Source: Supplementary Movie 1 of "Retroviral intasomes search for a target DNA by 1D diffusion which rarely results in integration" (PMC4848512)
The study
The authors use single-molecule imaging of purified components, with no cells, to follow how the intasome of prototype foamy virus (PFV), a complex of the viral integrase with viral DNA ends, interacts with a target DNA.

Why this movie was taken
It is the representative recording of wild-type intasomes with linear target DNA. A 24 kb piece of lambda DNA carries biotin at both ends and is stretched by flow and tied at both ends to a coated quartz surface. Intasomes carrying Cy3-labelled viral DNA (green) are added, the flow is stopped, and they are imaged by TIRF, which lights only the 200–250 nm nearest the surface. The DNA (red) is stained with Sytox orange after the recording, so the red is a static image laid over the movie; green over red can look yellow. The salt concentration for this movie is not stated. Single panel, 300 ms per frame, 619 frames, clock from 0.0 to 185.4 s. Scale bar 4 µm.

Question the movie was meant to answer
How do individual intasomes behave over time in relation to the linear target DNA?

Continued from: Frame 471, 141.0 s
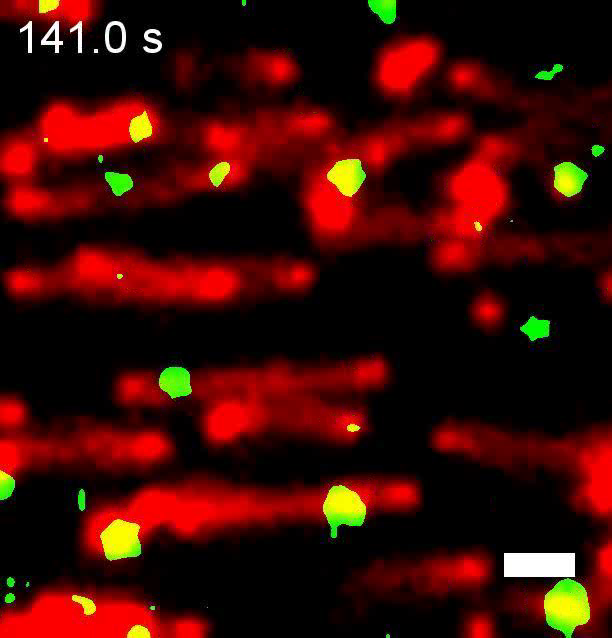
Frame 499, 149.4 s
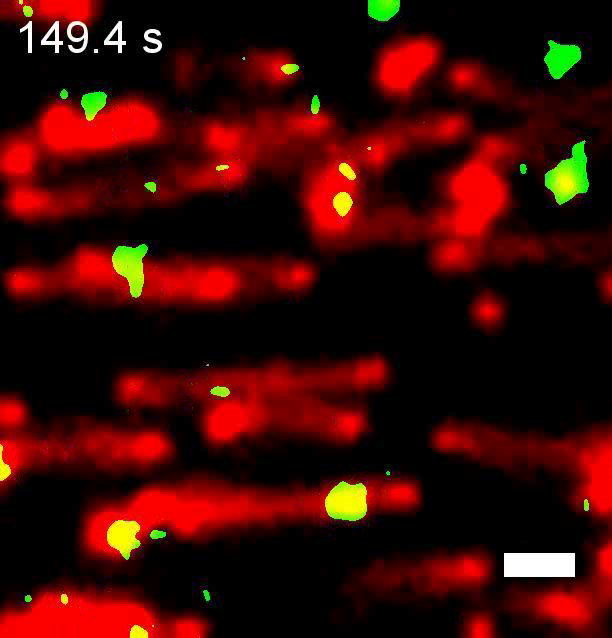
The merged intasomes on the fourth strand, just above the short one, travel as one signal and then mostly disappear, leaving a small remnant still on the DNA. The signal shifts about 1.3 µm inward by 145.2 s, is reduced to a speck at 145.8 s, and stays small as it reaches about 2.5 µm inward at 149.4 s. One partner probably dissociated or bleached while the other kept scanning, although a single complex farther from the surface would also look dim.

On the lowest long strand, the right-hand pair elongates at 146.4 s, is about 3 µm apart at 147.0 s and rejoins by 149.4 s, so neither partner had been lost. On the third strand, signal returns brightly at 146.4 s and separates into two about 1.5 µm apart at 147.0 s before closing again, so a second intasome has joined there or had been unresolved. The top strand's complex reverses direction more than once, as unbiased diffusion predicts.

The bright signal on the distant DNA spot is gone by 142.2 s, after about 5 s, so it was only a brief visitor. At 142.8 s ragged Cy3-labelled material shows at lower left, mostly off DNA, and has gone by 144.0 s, probably drifting past. The short strand's remnant is undetected from 145.8 s.

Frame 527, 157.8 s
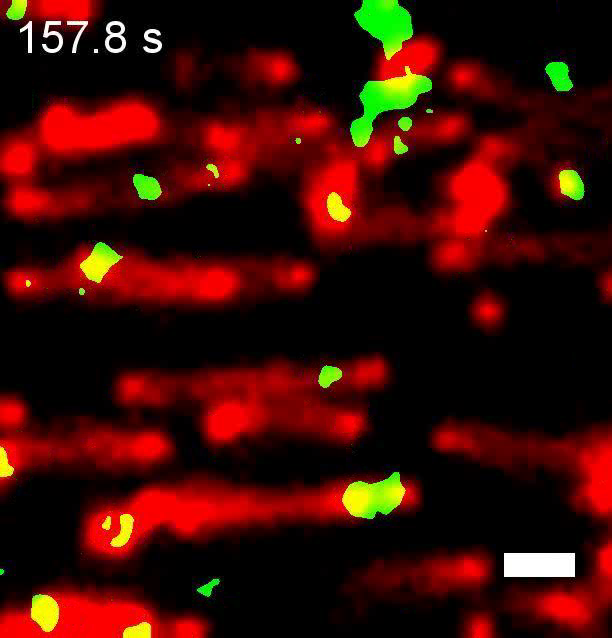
A large mass of Cy3-labelled material, probably an intasome aggregate or loose cluster, reaches the surface from solution beside the compact DNA near the upper edge. It is absent at 157.2 s, spans about 4.5 µm at 157.8 s and lies mostly off stained DNA, so sliding cannot explain it. Whether it binds is not yet known.

On the third strand, the signal elongates toward the left end by 152.4 s, splits into two about 3 µm apart by 154.8 s, draws closer, and is single from 156.6 s. Two intasomes probably met again, although the left one may have been lost.

On the lowest long strand, the right-hand pair shifts about 1.5 µm rightward and becomes two-lobed, while the left-hand signal dims in place. The faint remnant on the fourth strand ends about 6 µm farther right. It is seen at successive positions along the way, so this is probably one long slide by a complex that outlived its brighter partner; gaps near 155 to 157 s and a brief signal on the short strand at 156.0 s leave a new landing possible.

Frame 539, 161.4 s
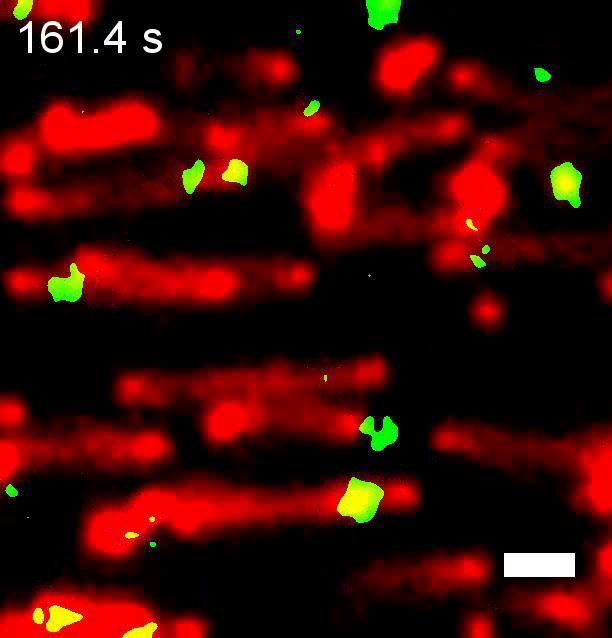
The large Cy3 mass does not settle: it is gone within 0.6 s. Probably a loose aggregate drifted through the TIRF layer without binding. A ragged signal flashes over compact DNA about 7 µm away at 158.4 s, but flashes have occurred there throughout, so nothing links the two. Long dwell thus isn't automatic for Cy3-labelled material near DNA.

The tethered strands show continued one-dimensional diffusion. On the second strand, the left-hand intasome slides about 2.5 µm right, bridges with its neighbour at 160.2 s and separates by 160.8 s. The third strand's complex holds for about 3 s, then jumps nearly 2 µm left, again opposing flow. The lowest long strand's right-hand pair contracts, parts at 159.6 s and merges again by 161.4 s, while the left-hand signal brightens strongly, then breaks into specks, so its fate is open.

From 159.6 s a complex appears about a micrometre beyond the right end of the short strand as the one on the fourth strand fades to a speck. It lies off the stained DNA and away from the earlier short-strand signals, so it may be adsorbed or on slack DNA; transfer or a separate landing could have brought it there.

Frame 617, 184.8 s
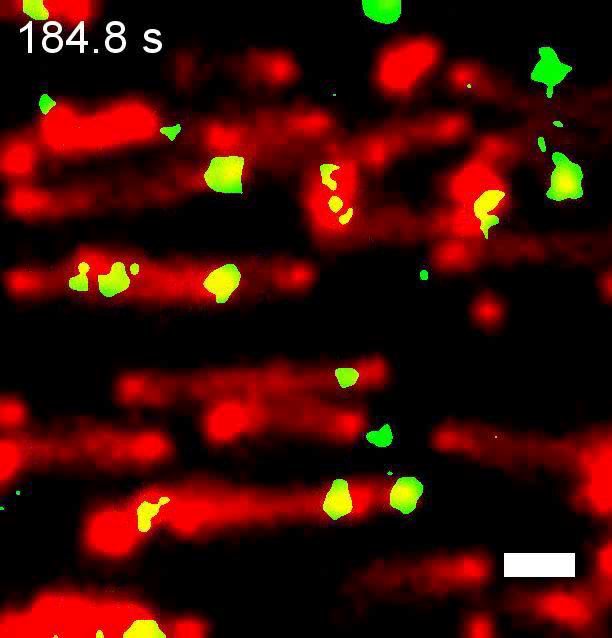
Nearly three minutes in, intasomes are still diffusing along the stretched DNA, and none there clearly commits. On the lowest long strand, the right-hand pair stays merged or bridged until 171.0 s, is apart by 172.8 s, and ends nearly 4 µm apart, one near the DNA end. The left-hand complex brightens again, goes undetected at 177.0 s and reappears about 1.5 µm inward, so its break into specks was not dissociation.

The third strand repeatedly shows two signals. At 182.4 s another separates from them, by 183.6 s it is bright some 5 µm to the right, and it is still there at 184.8 s: a fast slide from the group, or a separate landing. On the second strand, a pair has looked single and bright since 172.8 s: a longer encounter, unresolved partings or loss of one are all possible.

The fourth strand's complex, near the right end, and the signal beyond the short strand are now visible together, which makes one complex moving between them less likely. The complex on the compact DNA spot near the right edge has not moved since 100.8 s; adsorption, trapping and insertion remain open.

Stretched strands in the stain made afterwards show no sign of cutting by concerted insertion, but compact spots could be cut or singly tethered DNA, and that stain cannot date them. Most contact here is probably unproductive search.

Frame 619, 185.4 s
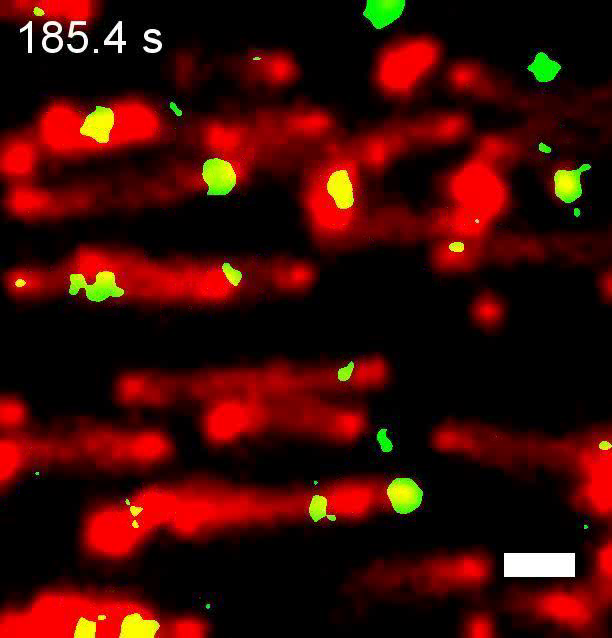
Intasomes are still sampling DNA as the recording ends, with nothing in these last 0.6 s indicating commitment. On the lowest long strand, the right-hand complex holds near the DNA end while its partner moves about 1 µm farther left and dims, probably another independent diffusive step. The left-hand complex falls to specks again, which earlier recoveries show is poor evidence of loss. On the third strand, the complex that had separated to the right shrinks almost in place; dissociation, blinking or movement away from the surface could look the same. Its two left-hand neighbours bridge again.

A bright complex appears mid-strand on the thick DNA at upper left. It may be new from solution, or the top strand's own complex, which has been shuttling along this stretch, after a fast step. Taken together, the movie supports long one-dimensional searches with repeated reversals and encounters, occasional exchange with solution and a few immobile signals, but it cannot show whether any intasome completed strand transfer.

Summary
The PFV intasome is an integrase complex that must bring viral DNA ends to a bendable target site. Here, intasomes appear to search by thermally driven one-dimensional diffusion: Cy3 signals move along tethered DNA and reverse repeatedly, while neighbours move oppositely or stay put. Several complexes lie near DNA at 0.0 s. On the top strand, one lands at 27.6 s and ranges over about three-fifths of the strand by 58.8 s, when it meets a nearly stationary neighbour; they look joined until 72.0 s, and then one slides away. Other encounters are shorter, as at 60.6–68.4 s on the third and fourth strands. Some pause near ends, then move inward (69.6–77.4 s). A bright cluster at the third strand's end loses one member by sliding at 25.2 s and is gone at 39.0 s. A brighter object is probably on the lowest long strand at 120.0–125.4 s, on the short strand at 126.0–135.6 s, and perhaps on a third DNA at 136.8–141.6 s. A large mass passes through the TIRF layer at 157.8 s. Diffusion continues to 185.4 s, with no identifiable strand transfer.

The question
The movie answers partly. It clearly shows Cy3-labelled complexes moving back and forth along linear DNA; 27.6–58.8 s on the top strand, 60.6–68.4 s on the third and fourth, and 149.4–157.8 s on the fourth are the best stretches. Mobile complexes have an apparent diffusion coefficient of roughly 0.2–0.4 µm²/s by the scale bar. A signal at the upper edge stays within about 0.1 µm from 0.0 to 185.4 s, and movements oppose each other, which argues against flow or stage drift. Identity is uncertain after encounters and gaps, so lifetimes are insecure. Distances and rates are also uncertain: 24 kb should span about 8 µm, but several strands measure about twice that, so true distances may be half and diffusion coefficients a quarter. The movie cannot separate continuous sliding from short hops, or completed integration from a long pause. In two companion recordings that the authors assign to integration, the complex halts and stays confined for the rest of the sequence; no complex seen sliding here does that. A complex on a compact DNA spot is immobile from 100.8 s to the end, but it was not seen to slide first. Frequent integration looks unlikely, but a rate needs many trajectories and a strand-transfer readout.

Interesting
First, intasomes meet and separate, usually within a few seconds but after 13 s on the top strand (58.8–72.0 s). They may collide and rebound, pass each other by hopping, or stay together at one site. I am fairly sure of the encounters, but not of bypass. Two-colour intasomes would show whether order changes, and varying salt would test hopping.

Second, some signals hardly move: the top-strand neighbour (20–57 s) and the short-strand end (57.6–70.2 s). In other work, PFV intasomes bind strand breaks and gaps (PMC10624929), so nicked sites might hold them; attachment points, slack DNA or adsorption could do the same. Confidence is low. Targets with one placed nick, and occupancy mapped over many strands, would test it.

Third, a bright object seems to change DNA twice: one signal vanishes as another appears at 126.0 s, and again at 135.6–136.8 s. Clusters may bind and leave DNA as units. The first exchange is fairly convincing, the second less so because of the distance, and the composition is a guess, although PFV intasomes are known to aggregate (PMC6333793). Photobleaching steps could count dyes, and size-fractionated intasomes or higher salt would test for aggregation.

